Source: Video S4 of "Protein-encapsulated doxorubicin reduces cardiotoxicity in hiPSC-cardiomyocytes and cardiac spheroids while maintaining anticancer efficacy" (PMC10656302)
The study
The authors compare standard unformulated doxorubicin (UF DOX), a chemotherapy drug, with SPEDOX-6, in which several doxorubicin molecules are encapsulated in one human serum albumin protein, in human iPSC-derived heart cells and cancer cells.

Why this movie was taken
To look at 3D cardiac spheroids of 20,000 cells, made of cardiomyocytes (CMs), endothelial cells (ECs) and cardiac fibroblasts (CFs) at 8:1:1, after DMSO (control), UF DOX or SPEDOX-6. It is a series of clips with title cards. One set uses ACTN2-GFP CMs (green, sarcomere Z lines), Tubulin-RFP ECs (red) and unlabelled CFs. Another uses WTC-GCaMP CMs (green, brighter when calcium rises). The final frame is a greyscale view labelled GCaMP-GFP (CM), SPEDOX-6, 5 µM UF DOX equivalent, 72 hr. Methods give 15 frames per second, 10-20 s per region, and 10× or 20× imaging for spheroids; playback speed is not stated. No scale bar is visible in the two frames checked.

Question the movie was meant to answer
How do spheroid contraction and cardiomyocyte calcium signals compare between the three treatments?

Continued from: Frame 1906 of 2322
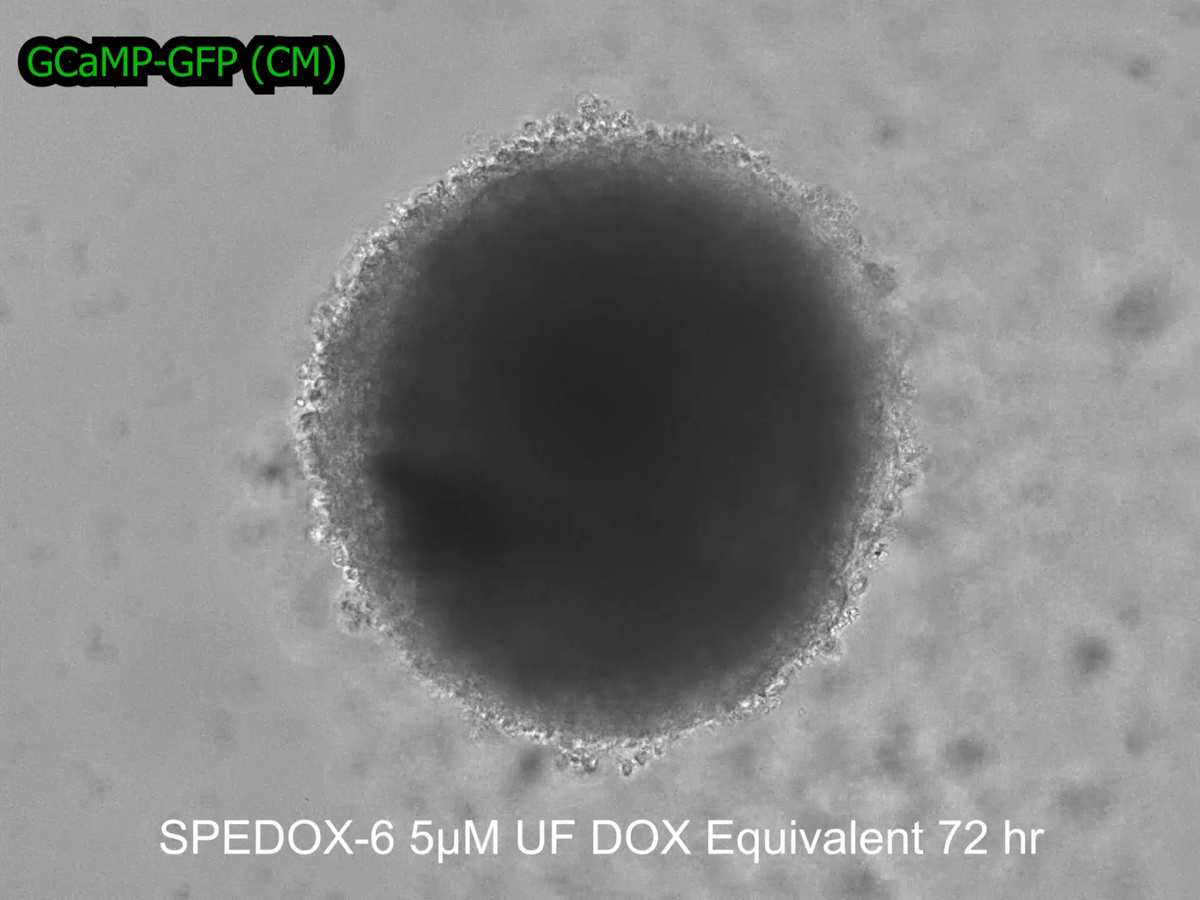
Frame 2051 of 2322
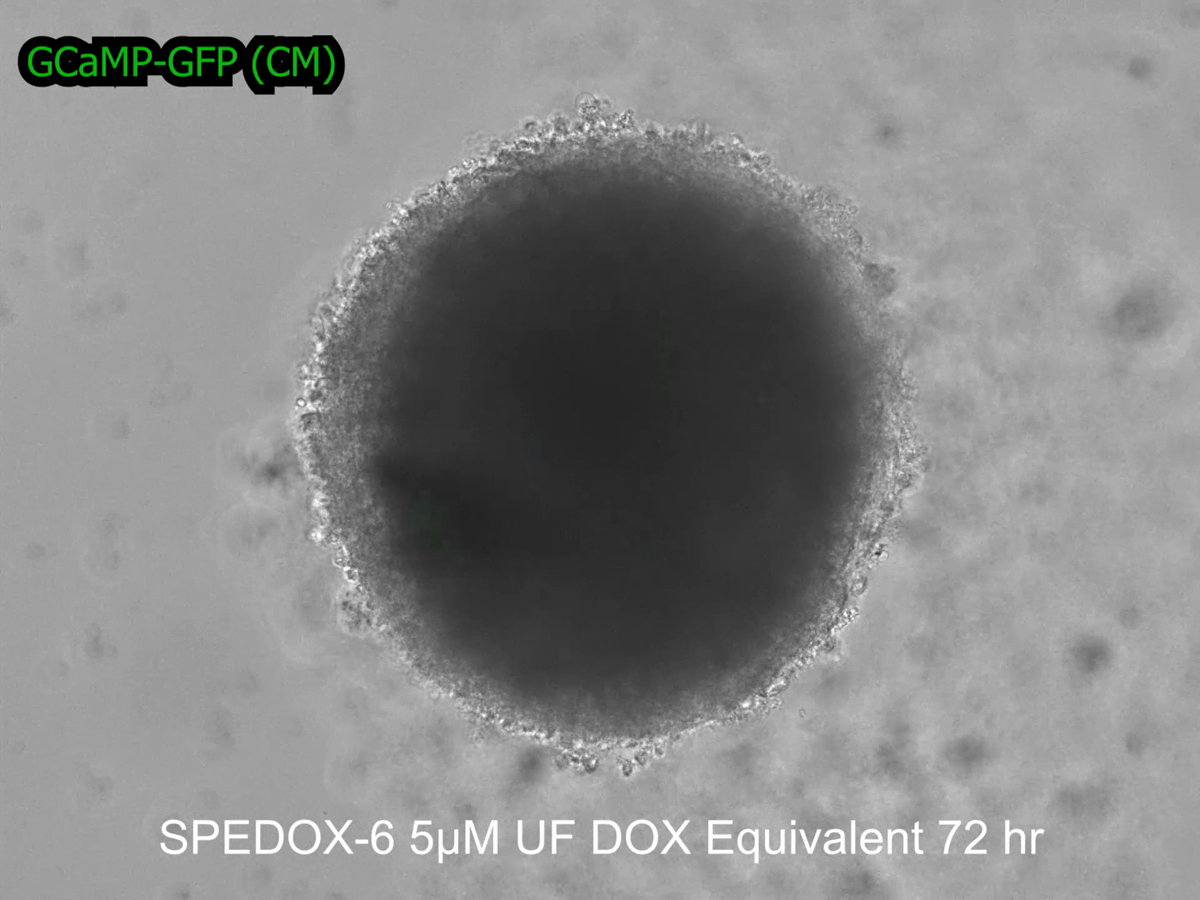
The SPEDOX-6 cardiomyocytes stay mostly quiet over about 145 frames, roughly 10 seconds if playback matches acquisition. The spheroid does not shorten, and its studded surface cells and dark inner wedge keep their places at every moment sampled. Those samples are about 24 frames apart, so a transient as long as the control's would probably have been caught. The interval is nonetheless shorter than the control's apparent 200-frame rest, so it cannot distinguish slow pacemaking from arrest.

At the last moment, a very faint GCaMP patch may appear within the dark wedge. If real, it could be a weak or local calcium rise, or the start of a wider one, implying living cardiomyocytes there. It sits barely above display level in a single sample without visible movement, so compression noise could also produce it.

The surface layer neither sheds nor spreads, so its injury predates this clip, as in the unformulated-drug spheroid.

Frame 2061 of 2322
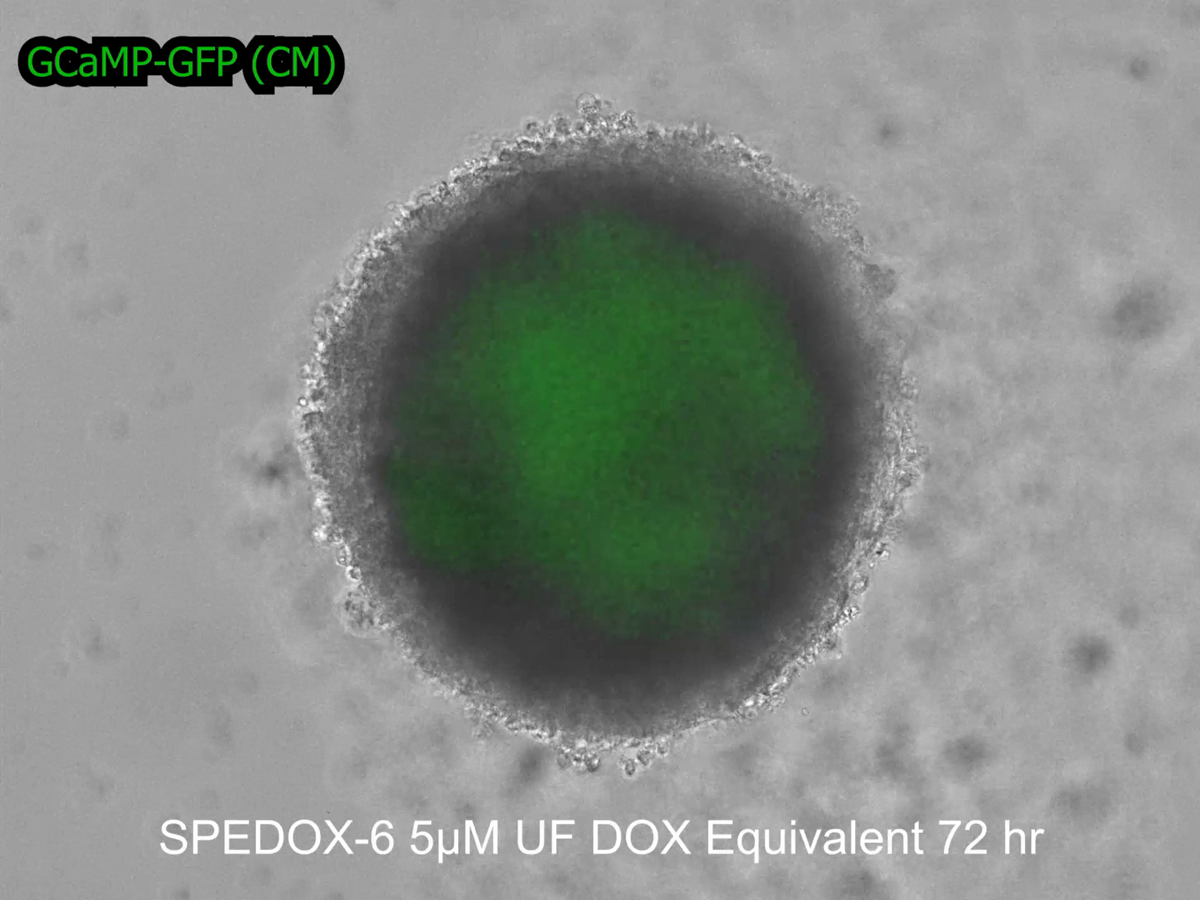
The SPEDOX-6 cardiomyocytes are alive, excitable and contracting: a calcium transient lights much of the spheroid's interior and the tissue moves with it. GCaMP appears over a broad, patchy central area within a few frames of the faint wedge signal and is still brightening at ten frames, under a second if playback matches acquisition. Such a wide, rapid rise suggests excitation still spreads through coupled cells, with L-type entry and sarcoplasmic reticulum release probably working. The wedge signal I thought might be noise was probably real, though it need not mark a pacemaker, since fluorescence shows earlier against darker tissue.

As calcium rises, the studded rim on the wedge side pulls inward by a little under 1% of the spheroid's width while the loose material outside stays still. Several diameters shorten by about 0.3 to 0.5%, against 2 to 2.5% near the control's long axis. Contraction is therefore present but small in this view. Sarcomere injury, a smaller calcium rise, shortening along the unseen axis, or poor transmission through the damaged surface could explain that. The outer layer stays GCaMP-dark, fitting cell death or non-cardiomyocytes, but focus contributes. Calcium cycling with movement persists here, while neither was detected with unformulated doxorubicin.

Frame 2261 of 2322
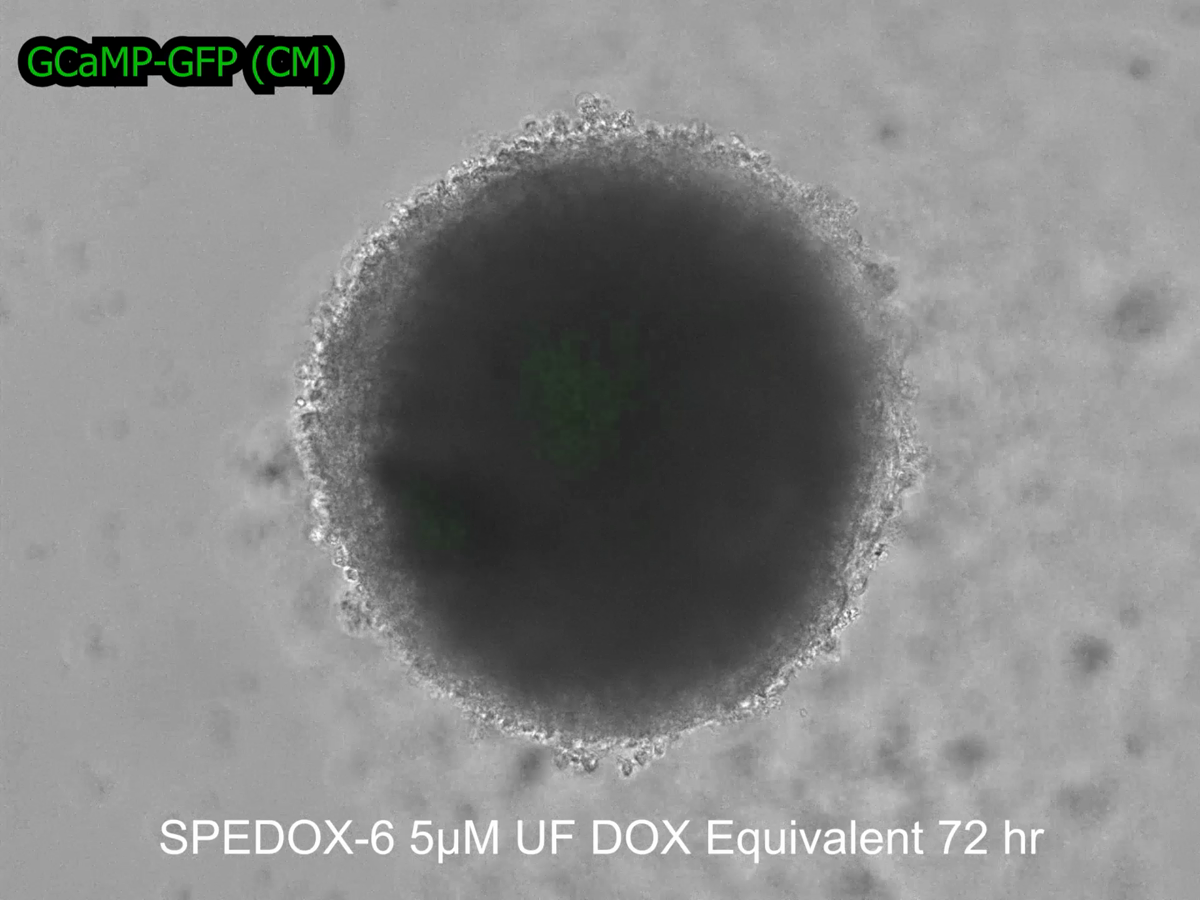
The SPEDOX-6 cardiomyocytes clear their calcium, relax, rest, and begin a second transient, so the earlier activity was not a single late discharge. GCaMP peaks near frame 2065, falls to two residual patches, one central and one in the dark wedge, and is gone by about frame 2105. From first faint signal the transient lasts about 55 frames, close to the control's, which suggests that SERCA and sodium-calcium exchange still work. The rim that had pulled inward on the wedge side moves back as calcium falls, so relaxation follows calcium clearance.

After about 155 frames of rest, the same two patches reappear. This is an upstroke, since calcium was undetectable just before. Onsets lie about 212 frames apart, 14 seconds if playback matches acquisition, matching the spacing in the GCaMP control, so the earlier silence fits slow pacemaking rather than arrest.

The recovered movement is several times smaller than the control's, so shortening seen in this view is weak even though calcium timing is preserved. The unformulated-drug spheroid stayed silent longer than this interval, although each condition is one spheroid.

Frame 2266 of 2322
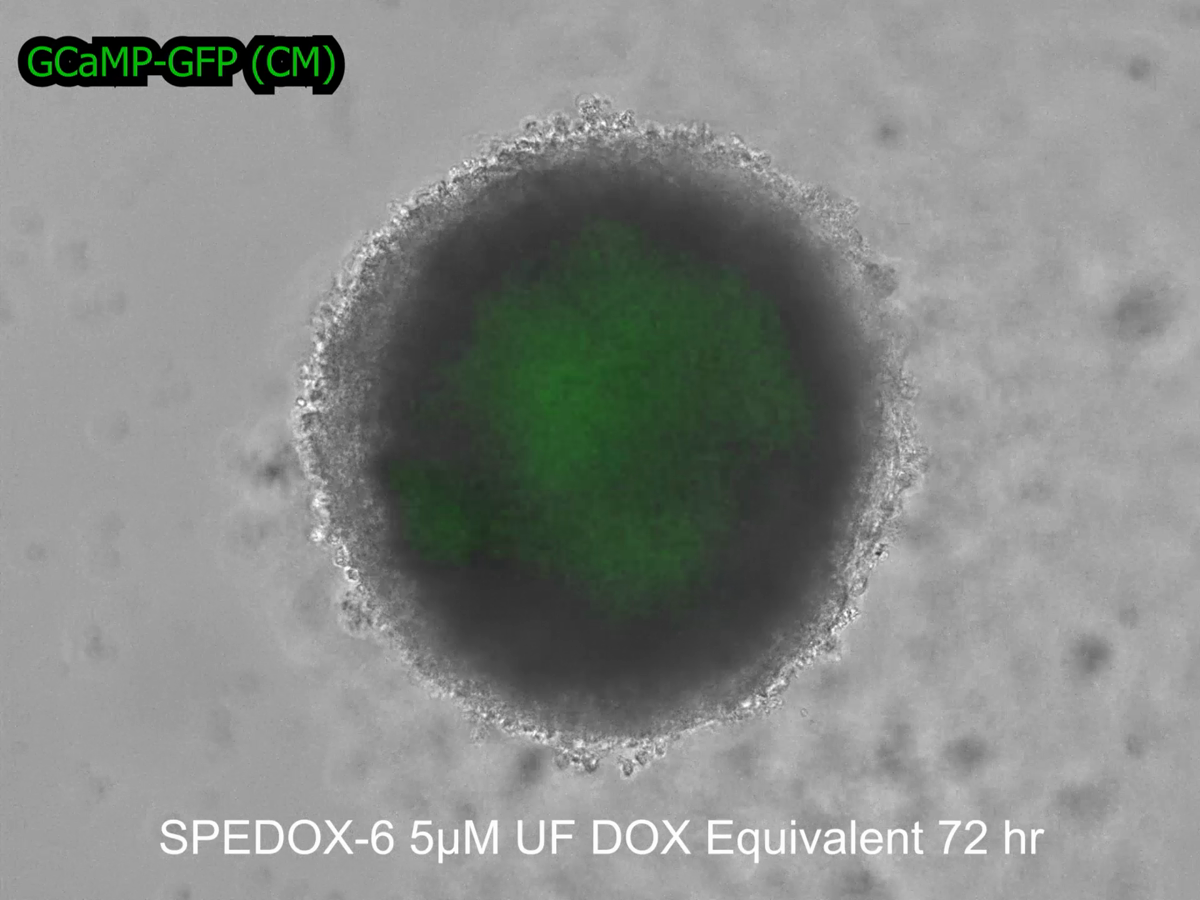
The SPEDOX-6 cardiomyocytes are firing a full second calcium transient. Within a few frames GCaMP rises from the two dim patches to a broad, lobed area of the interior. This repeat at about 212 frames supports slow, recurrent pacemaking, though one interval cannot establish rhythm.

The rise should not be read as a slow travelling wave. In other iPSC-cardiomyocyte tissue, excitation would cross a spheroid within roughly one frame at 15 per second. The signal probably widens because calcium and indicator rise together in coupled cells, and brighter or better-exposed regions pass display level first; the lobes match those of the first beat.

The studded rim is already starting to move on the wedge side, as it did in the first beat, so excitation again leads to contraction. Five frames are too early for peak shortening. The outer tissue stays GCaMP-dark, so its cells may be injured, non-cardiomyocyte or below detection.

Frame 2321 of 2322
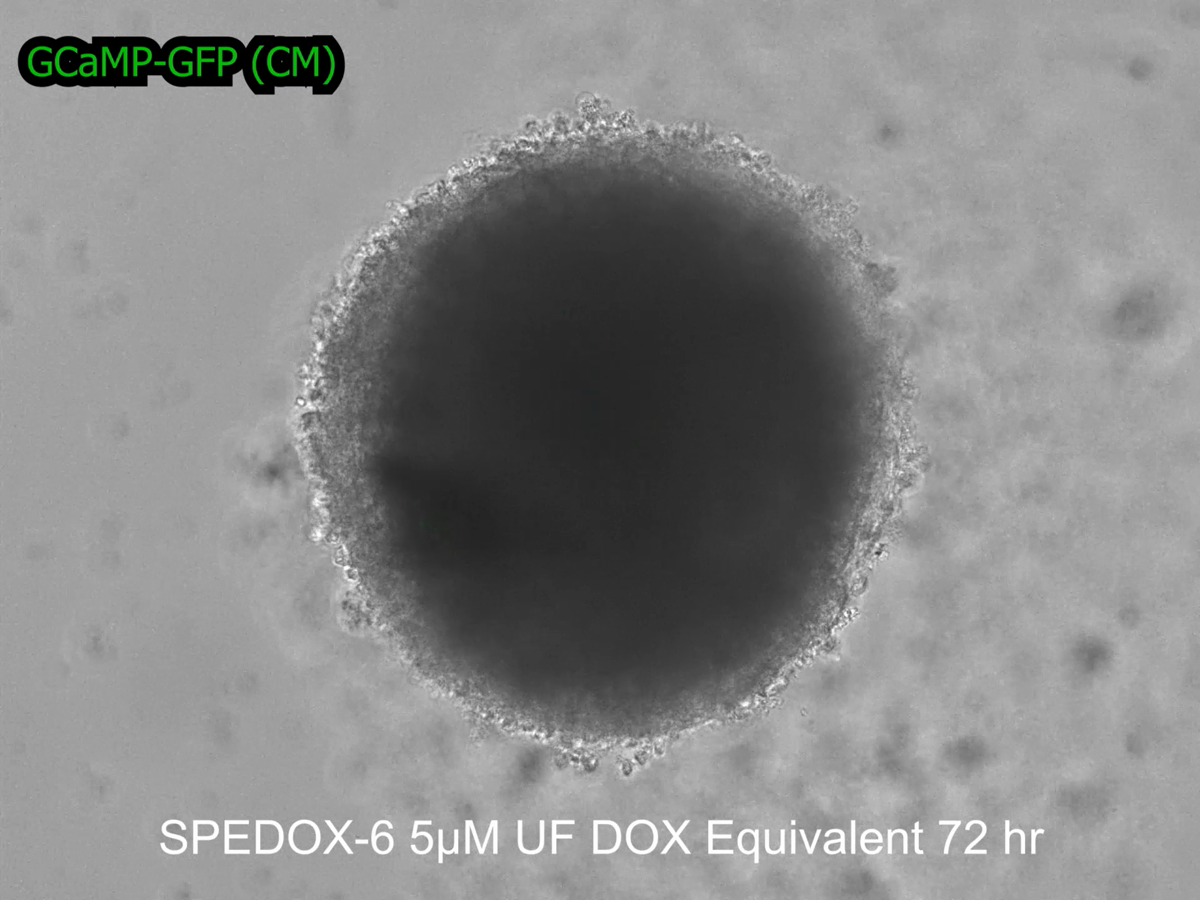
The SPEDOX-6 cardiomyocytes complete their second calcium transient and contraction and return to rest. GCaMP peaks across the interior about seven frames into this interval, shrinks to the same central and wedge patches by frame 2303, and is gone by the end. From first faint signal, the transient lasts roughly 50 frames, about 3.5 seconds if playback matches acquisition. Its pattern and duration resemble the first, so release and clearance, probably through SERCA and sodium-calcium exchange, are repeatable. The late collapse of the lit area partly reflects fluorescence falling below display level.

The studded rim on the wedge side pulls in around peak calcium and eases back as the signal fades, with diameters again shortening by up to about 0.5%. The movement is nearly identical to the first beat's, so it is a reproducible, weak contraction. Damaged sarcomeres, a smaller calcium rise or shortening along the unseen axis could each limit it.

Across these single spheroids, DMSO shows calcium cycling with strong contraction, SPEDOX-6 shows calcium cycling with a contraction several times smaller in this view, and unformulated doxorubicin shows neither. Packaging thus appears to preserve excitation-contraction coupling, with reduced shortening, though replicates and force measurements are needed.

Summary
Cardiac spheroids beat when coupled cardiomyocytes depolarise, release calcium and shorten their sarcomeres; from other work, doxorubicin damages mitochondria, calcium handling and sarcomeres. Each treatment is shown at 72 hours in separate spheroids, so these are comparisons and not progressive changes.

In the ACTN2-GFP clips, the DMSO spheroid (frames 253-501) beat rhythmically about every 34 frames. The UF DOX spheroid (505-757) did not beat; its cardiomyocyte signal was clumped beneath a GFP-poor rim and its drug signal was at display ceiling. The SPEDOX-6 spheroid (761-1005) kept GFP-channel signal to its surface, partly perhaps drug bleed-through, and contracted twice, near 830 and 935.

In the GCaMP clips, the DMSO spheroid (1261-1593) had a smooth border and fired two saturating calcium transients about 212 frames apart, each with 2 to 2.5% shortening near its long axis. The UF DOX spheroid (about 1596-1901) had a loose, granular rim and showed neither calcium transients nor movement. The SPEDOX-6 spheroid (1905-2321) had a thin layer of rounded surface cells. Its cardiomyocytes fired two broad transients, from about 2049 and 2261, each with a small contraction, up to about 0.5% in diameter and most obvious at one side of the rim.

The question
The movie answers this qualitatively. Contraction ranks DMSO, then SPEDOX-6, then UF DOX in both sets: rhythmic, slower and absent in the ACTN2 clips; strong, weak and absent in the GCaMP clips. Calcium transients recurred in DMSO and SPEDOX-6 with similar duration (about 50 to 60 frames) and spacing, and were absent in UF DOX, although rare or weak beats could be missed and dead cells may have lost GCaMP. SPEDOX-6 transients were much dimmer than the control's, but display settings, GCaMP expression, focus or light absorption by drug could cause that. Other spheroids in the study's Video S3 agree: DMSO and SPEDOX-6 beat, the latter less often, and UF DOX does not. A later paper on SPEDOX-6 also summarises the original study as showing maintained function in treated cardiomyocytes and spheroids (PMC11899045). With one spheroid per condition in each set and few beats, sizes and rates remain provisional. Times in seconds are uncertain too: at 15 frames per second the last clip would last about 28 seconds, longer than the 10-20 seconds stated, so playback may be faster.

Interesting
1. The SPEDOX-6 spheroid couples calcium to contraction, but shortens several times less than control in the GCaMP clips. Sarcomere injury, a smaller calcium rise, or movement along the unseen axis could explain it. Confidence is high that it contracts, moderate that shortening is reduced in this view, low about the cause. Simultaneous calibrated calcium and force recording, followed by sarcomere staining, would test this.

2. Beat interval differs between sets: about 34 frames (DMSO) and 104 (SPEDOX-6) with ACTN2, yet about 212 for both with GCaMP. Drug may slow pacemaking, but cell line or spheroid differences are as large. Confidence is low; many spheroids per line, recorded before and after treatment, would settle it.

3. Damage appears concentrated at the surface, as a thin layer of rounded cells with SPEDOX-6 and a broader granular fringe with UF DOX. Drug may penetrate as a gradient, which albumin packaging could alter. Confidence is moderate for the surface difference and low for the mechanism, since the core is opaque. Sectioned spheroids stained for cell identity, death markers and drug would show who is injured and how deep.

4. In SPEDOX-6, the same central and wedge patches appear early and fade last in both transients. They could be regions of slower calcium clearance, but higher GCaMP expression or better visibility is as likely; confidence is low. Ratiometric calcium imaging with fast optical mapping would separate these and locate any pacemaker.

